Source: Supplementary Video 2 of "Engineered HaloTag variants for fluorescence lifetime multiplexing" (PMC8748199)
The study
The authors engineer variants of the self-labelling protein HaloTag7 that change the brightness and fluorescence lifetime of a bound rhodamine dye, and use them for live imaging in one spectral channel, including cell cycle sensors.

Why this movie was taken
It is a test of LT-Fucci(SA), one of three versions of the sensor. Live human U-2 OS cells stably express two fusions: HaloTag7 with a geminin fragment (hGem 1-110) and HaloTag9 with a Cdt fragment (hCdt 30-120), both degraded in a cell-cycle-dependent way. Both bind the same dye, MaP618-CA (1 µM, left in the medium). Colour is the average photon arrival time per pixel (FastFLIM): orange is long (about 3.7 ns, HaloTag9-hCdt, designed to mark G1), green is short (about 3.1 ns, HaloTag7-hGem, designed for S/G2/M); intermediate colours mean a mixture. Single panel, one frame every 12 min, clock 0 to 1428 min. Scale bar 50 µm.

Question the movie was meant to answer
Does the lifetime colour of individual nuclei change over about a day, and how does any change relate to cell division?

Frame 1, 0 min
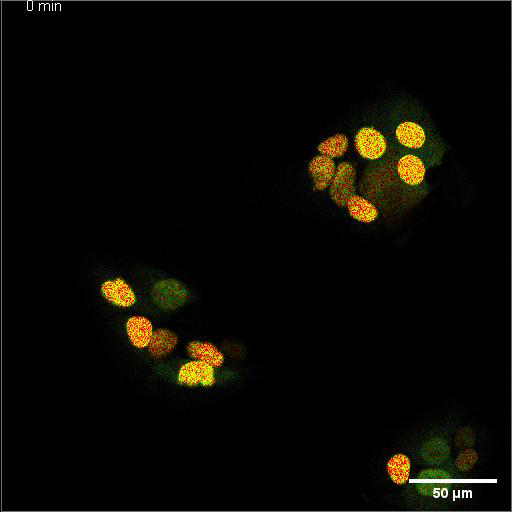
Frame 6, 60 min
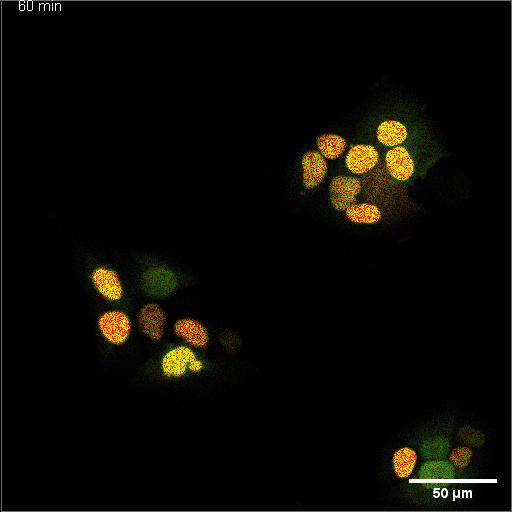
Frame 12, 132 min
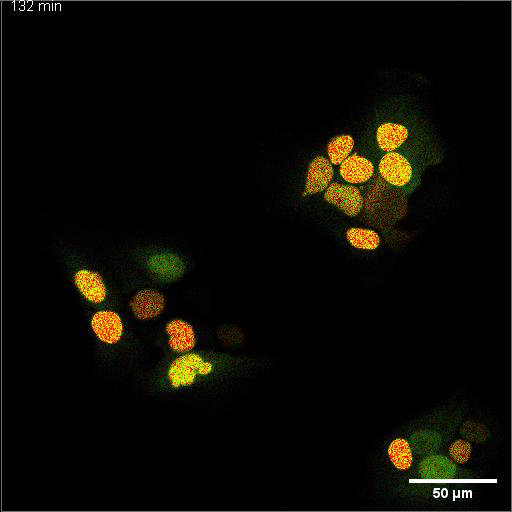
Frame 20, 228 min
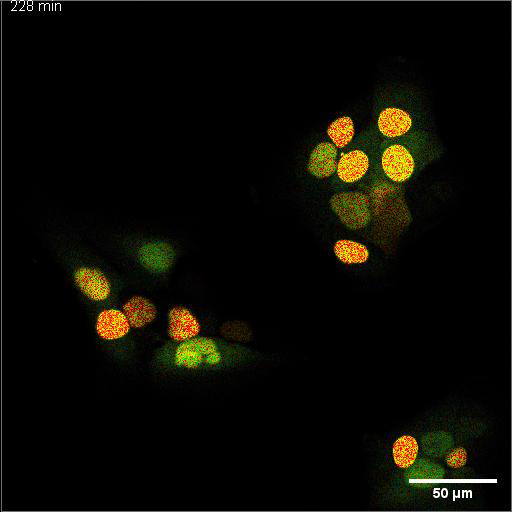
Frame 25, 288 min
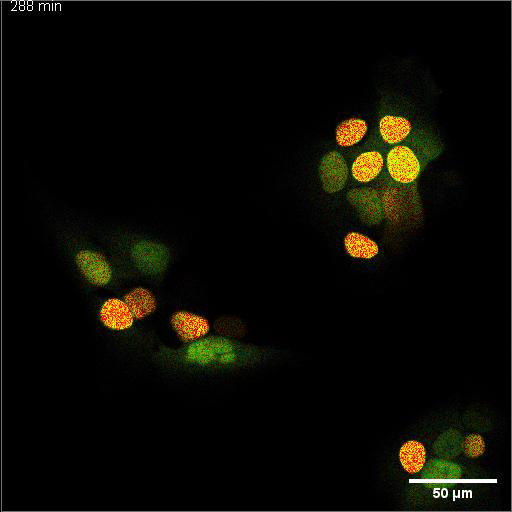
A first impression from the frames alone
HGem and hCdt appear to coexist for up to about 15 hours before hCdt is lost. Seen: three neighbouring nuclei have intermediate lifetimes from the first frame, within short-lifetime cytoplasm. They become hGem-dominated at about 516, 864 and 960 min. Known: overlap of these reporters is expected around G1/S. Inference: such a long and variable overlap suggests that APC/C-Cdh1 inactivation (hGem rise) and hCdt destruction are separated by many hours in these cells. They may sit in a prolonged G1/S state, or strong expression may saturate hCdt destruction. If so, hGem dominance marks completed hCdt loss, not S-phase entry. The 6-12 h intervals from switch to mitosis would then not measure S/G2 length. Very bright signal can also shorten apparent lifetime, so mixing needs proof.

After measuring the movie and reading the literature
A slow cell-cycle reporter handover, mostly as designed
Three neighbouring nuclei show a mixture of two cell-cycle reporters and hand over from one to the other in about 5-7 hours, as this sensor version is drawn to do, but the claimed continuous 15-hour overlap is not shown because its weak early part could come from overlying cytoplasm.

What cannot be shown comes first: this file holds no decay curves and no S-phase marker, and its brightest pixels are clipped. A continuous 15-hour coexistence is not established.

Three of three named nuclei do start yellow, with short-lifetime fractions of 0.23-0.32 against at most 0.10 in seven orange nuclei. They turn green at 516, 852 and 948 min, as the reader saw. In two of the three, however, the mixture falls in the first 3-4 h and stays low until about 9 h. If the local green cytoplasm lay fully over those nuclei, the minima would drop to 0.09-0.10, no different from orange nuclei. From about frame 46 the mixture survives that subtraction. The firm overlap is the climb: 5.0-6.6 h in the three nuclei and 3.0-5.4 h in four others. An eighth nucleus changes in 108 min on a related measure.

The sister sensors are useful comparisons: same hGem fragment, P2A layout and integration system, same listed settings. The hCdt-like signal falls from 75 to 25% in a median 126 min in SA (n=8), 60 in CA (n=10) and 54 in SCA (n=12). SA nuclei are also more mixed when that fall begins. This fits slow removal of hCdt(30-120), which lacks the PIP box, rather than an unusual state of three cells. One field per sensor was filmed, so the comparison is indicative.

Two measurements do not help that reading. hGem at the start of hCdt loss, relative to its level afterwards, does not differ between sensors (0.74, 0.69, 0.61), and estimated midpoint hGem is alike in SA and SCA. Slower hCdt loss is seen; how far it trails S-phase entry is not.

The paper draws a mixed arc at G1/S for SA in S37C, using this field, and allows mixtures in its legend, without durations. Published work places SA yellow cells in S phase by DNA content, and almost all yellow cells take up EdU. The reader's practical warning, that green onset is not S-phase entry and that switch-to-mitosis time is not S/G2 length, rests on that work. Saturated destruction, prolonged G1/S and leaky hGem turnover remain untested. As a finding this is ordinary sensor behaviour; only the per-nucleus times are added.

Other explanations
(a) Overlying green cytoplasm makes the early plateau: in the worst case it removes the plateau of tracks 0 and 1 down to 0.09-0.10. Leading reading for the plateau, ~45%; cannot explain the later climb (0.19-0.21 remain at frame 46, then hCdt is lost).
(b) Steady low hGem from leaky turnover or strong expression: compatible with the plateau, ~30%; no absolute amounts.
(c) Truly prolonged G1/S or partial APC/C-Cdh1 activity: ~10% for the plateau; needs PCNA or EdU.
(d) Pile-up or clipping: ~5% as main cause. Orange nuclei displayed equally bright stay at f <=0.10, but brightness above the clip cannot be compared. Remaining ~10% of the plateau: unknown or mixed.
(e) Saturated hCdt destruction as contributor to the tail: ~25%, untested since expression is clipped. Brighter 0, 1, 4 fall in 180-216 min, dimmer 3 and 5 in 120, which fits; bright 7 and 9 fall in 108 and 132, which does not.
(f) Uncleaved P2A fusion: no test, ~3%.

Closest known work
PMC10958192 (opened), nearest: HeLa Fucci(SA)5 and (CA)5. Same: hCdt1(30/120) with hGem(1/110), SCF-Skp2 against APC-Cdh1, G1/S overlap, yellow SA cells of 2-4C DNA. Differs: fluorescent proteins, HeLa; its plotted traces were not viewed.
PMC4178124 (opened): yellow follows orange and precedes green, almost all yellow cells EdU-positive, lag between S entry and orange loss. Differs: beta-cell line, flow cytometry.
PMC7705701 (opened): SA double colour used as early S in HeLa.
PMC11219882 (opened): PIP-FUCCI, Cdt1(1-17) lost in <30 min at S onset.
PMC7576148: search abstract only. Sakaue-Sawano 2008/2017 and Grant 2018: not opened, leads only.
Left as new: only per-nucleus handover times for the HaloTag versions in U-2 OS (8, 10, 12 nuclei), a measurement rather than a finding.

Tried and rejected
Per-frame orange reference: drifted to ~3.8 in CA and SCA when orange nuclei ran out; replaced by a constant, and three constants give the same order. The 0.15 threshold: left-censored and crossed by the plateau. Absolute unmixing of the three nuclei: blocked by clipping. My earlier view that cytoplasm adds only a few percent was wrong: its possible share of nuclear signal is 9-18%. Expectation that hGem is closer to its post-switch level in SA at hCdt loss: not supported. Pile-up rejected only within the display range.

